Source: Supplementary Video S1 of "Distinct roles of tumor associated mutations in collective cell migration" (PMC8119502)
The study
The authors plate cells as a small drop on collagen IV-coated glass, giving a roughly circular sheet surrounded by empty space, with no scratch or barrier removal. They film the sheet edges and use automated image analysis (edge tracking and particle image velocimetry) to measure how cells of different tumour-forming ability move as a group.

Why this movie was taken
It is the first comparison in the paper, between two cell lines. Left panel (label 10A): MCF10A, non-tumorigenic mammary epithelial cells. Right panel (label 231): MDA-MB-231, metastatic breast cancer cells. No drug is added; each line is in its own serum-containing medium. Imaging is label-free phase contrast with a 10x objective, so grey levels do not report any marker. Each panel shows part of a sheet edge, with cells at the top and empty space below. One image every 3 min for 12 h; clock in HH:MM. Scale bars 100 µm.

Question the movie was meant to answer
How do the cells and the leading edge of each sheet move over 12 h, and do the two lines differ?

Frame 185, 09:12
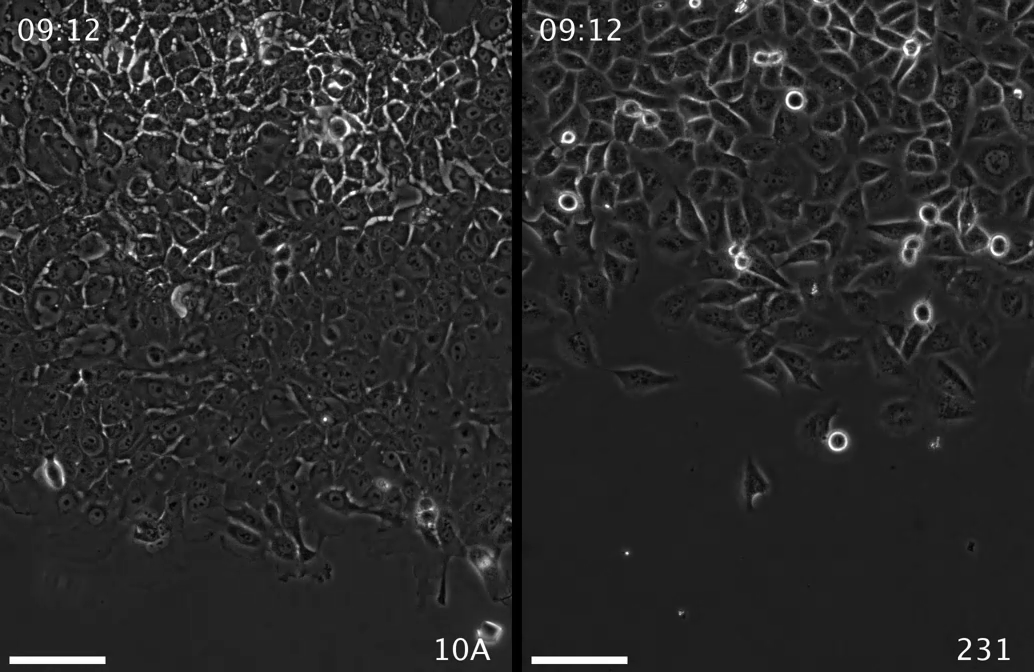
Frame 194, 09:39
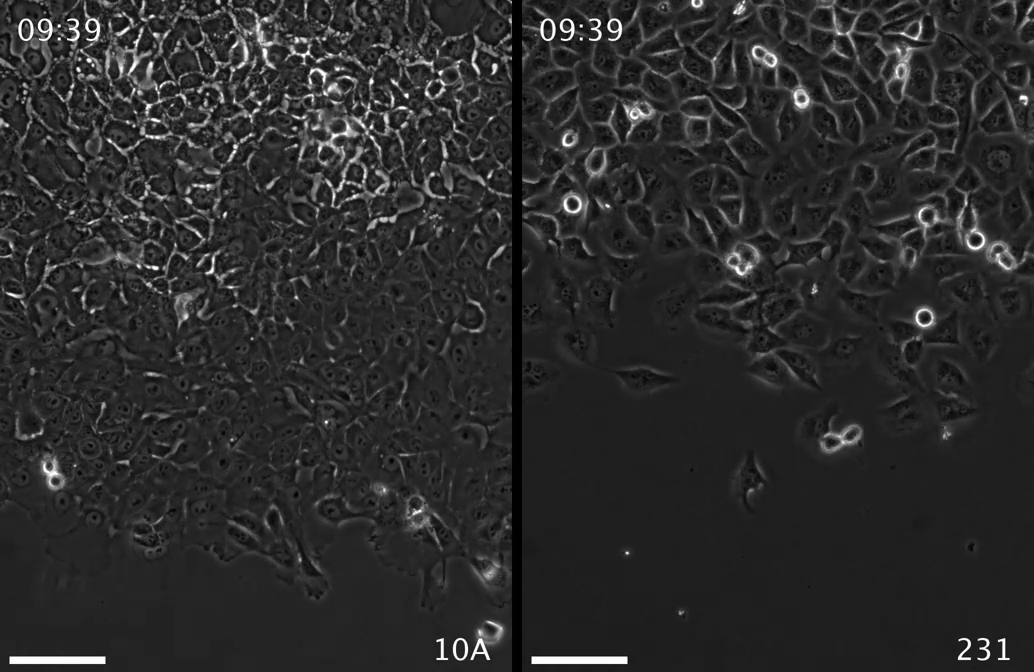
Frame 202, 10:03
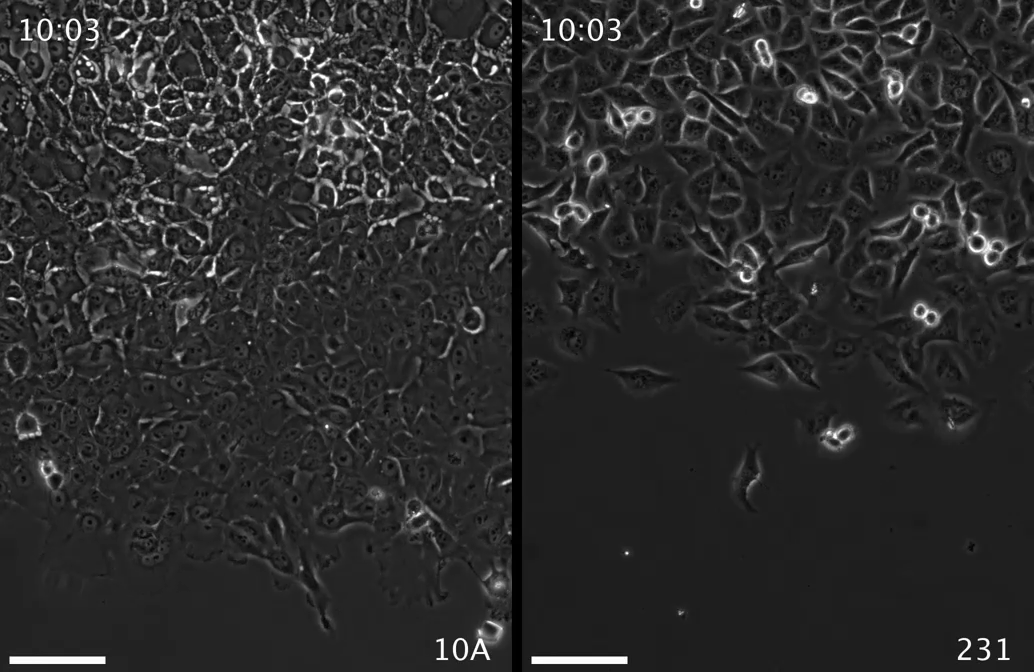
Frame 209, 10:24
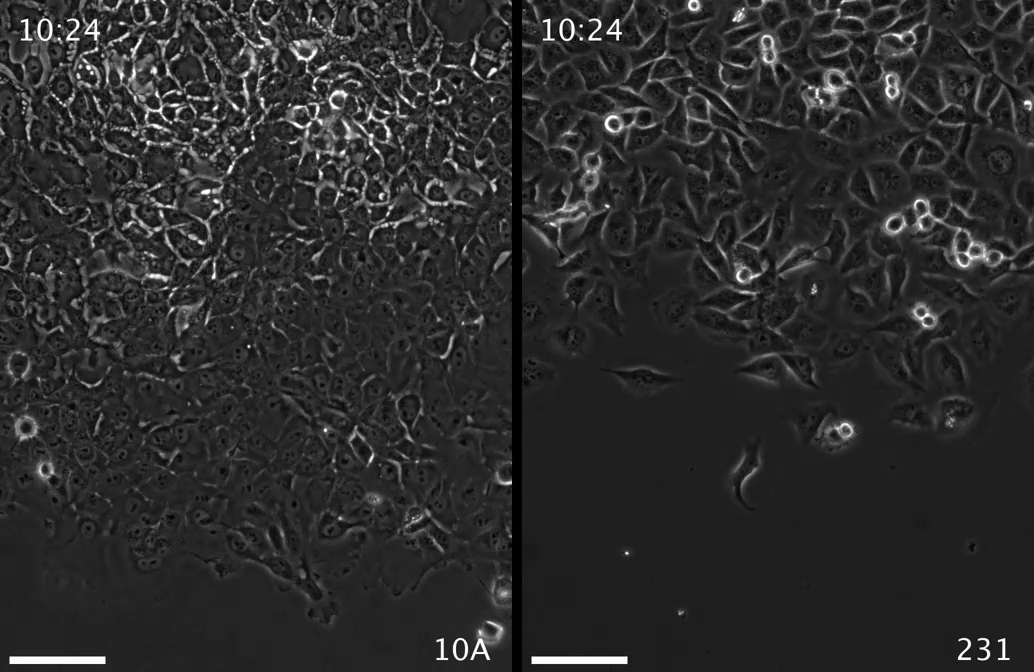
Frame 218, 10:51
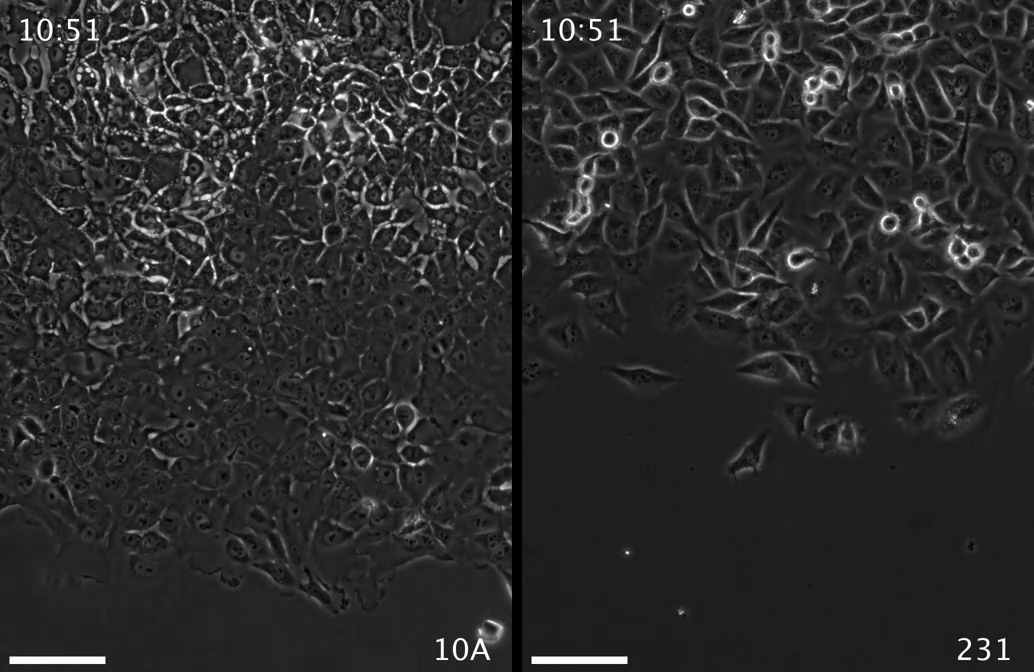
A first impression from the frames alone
A frontal MDA-MB-231 cell picks up a particle that had been fixed for about 9 h and carries it back toward the population. Seen: a bright, dash-shaped speck ahead of the front keeps the same position from 00:00 to about 08:54. By 09:12 it is dimmer and broken up. From about 09:36 it has left its site, and afterwards a speckled bright spot sits on or in a spread cell further inward and to the side (10:15-12:00), condensing into a bright spot by 11:39-12:00. By eye the displacement is several tens of micrometres against the scale bar. Other specks on open substrate stay fixed throughout, as does a speckled mark deeper in the population that cells pass over. This argues against stage drift. Inference: the cell captured the debris, by surface adhesion with retrograde transport or by engulfment, and dragged it rearward. It would show that frontal cells actively probe and pull on the substrate even though the front gains little. The notes do not mention it.

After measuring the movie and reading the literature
Cancer cell grabs a speck and carries it
In one case, a speck that had lain still on the glass for almost nine hours began to move when the thin edge of a breast cancer cell lay beside it, turned over, and ended up beside the cell body, which is what cells are known to do with loose particles.

The first reader saw something real, once: one particle and one cell. In the MDA-MB-231 panel a bright, rod-like object about 16 by 5 µm lies on bare substrate in front of the cells. It keeps its place for almost nine hours, with the same sub-pixel jitter as other specks. A flat cell above it spreads a thin margin downward, which by eye lies alongside the object by about frame 172. At frame 179 (08:54) the object shifts. It covers a net 34 µm in 72 min, 0.47 µm/min, with two short reversals of 3-4 µm, while three reference specks stay within 1.2 µm. Stage drift is excluded.

The object ends up beside the cell body. Their separation falls from 41 to about 15 pixels between frames 182 and 210, though some of the early approach is the body moving toward it; then it widens to about 20 as both shift sideways. Net displacement is 50 µm: 31 toward the sheet and 39 sideways, so 'carried back toward the population' is only part of the path.

The reader thought the particle broke up. Its bright area drops from 98 to about 30 pixels but later returns to 91-99, with length and width again 15.6 by 5.3 pixels at a new angle. The likely reading is one object that was turned or lifted, then laid flat. This also answers the reader's refutation test, that the later spot is an unrelated granular or dying cell.

The modest interpretation holds for this event: a frontal cell moved the particle inward. The speed fits published lamellum flow, but is about six times slower than beads carried on fibroblast lamellipodia. Mechanism is untested. Phase contrast cannot separate surface riding from engulfment, and the left-hand neighbour may have given the first nudge. That frontal cells actively probe and pull on the substrate does not follow from one loose object.

It is not a general habit in what I could view: of five marks crossed by cells, one moved (one of two here, none of three under MCF10A). The others may be firmly attached. MDA-MB-231 is filmed only once, so repetition cannot be tested.

The paper does not discuss the event, although Fig. 1b shows the speck outside the sheet at 00:00 and inside the drawn edge at 12:00. Collagen clumps, mentioned in Methods, are a possible identity. The nearest work, phagokinetic tracks, already shows MDA-MB-231 cells clearing beads from their path. What remains is one clear example of known behaviour.

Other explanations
1. Floated off, with the later spot an unrelated granule or dying cell: about 2%. Against: 3-min track and recovery of the same 15.6 x 5 px outline.
2. Stage drift or splice: under 1%. Specks hold within 1.2 µm; no duplicate frames found.
3. The cell merely crawled over a fixed particle: about 1%. Against: 50 µm displacement relative to fixed specks.
4. Spontaneous detachment or medium flow that brought it to the cell: about 5%. For: two short reversals and tumbling. Against: motion starts with the margin alongside and ends at the cell body.
5. The left neighbour started the movement: about 10-15% for the first 6 µm (it is still cell-driven, so compatible with the claim kept); its margin is also close at frames 181-183. The later journey is with the right-hand flat cell.
6. Engulfment versus surface riding: undecided, about even; not testable here.

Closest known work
NEAREST, PMC2195451 (passages opened): phagokinetic-track screen. Motile cells, MDA-MB-231 included, clear latex beads from fibronectin-coated wells, average track 13,500 µm2. Same: the same line removes particles from a matrix-coated surface as it moves. Differs: many beads, track-area readout, no single-particle path. It cites Albrecht-Buehler 1977 (not opened).
PMC6834317 (passages opened): MDA-MB-231 and MCF-7 clear colloidal gold.
PMC5299216 (passages opened): poly-d-lysine beads at the lamellipodium edge of Swiss 3T3 cells move toward the nucleus at about 46 nm/s (about 2.8 µm/min), at the speed of actin. Differs: placed beads, fibroblasts, about six times faster.
PMC2535565 (passages opened): retrograde flow ranges.
LEFT AS NEW: only one time-resolved path of one large irregular object on collagen IV; no new principle.

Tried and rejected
First body tracker slid onto the cell above; replaced by a confined tracker, which was seeded by eye at frame 182, masks the particle and is cut at y 392, so it is accurate to a few pixels at best. First automatic scan for fixed specks printed nothing, the second was unselective; the stricter one found the known particle as positive control (about 130 for 9 windows, then 12, then 0) and no other isolated speck in the MDA-MB-231 panel lost in this way. A mark at y 205, x 608 kept its signal (140-173), but whether cells touched it was not viewed, so it is not counted. The mark at y 289, x 815 was still at its site at frame 241 though cells crossed it. The S2 list was cut off, so absence there is not a firm negative. Reference 'd551' (up to 1.66 µm off) was unreliable and not used. Particle radius-limited centroids are less certain in the dim frames.

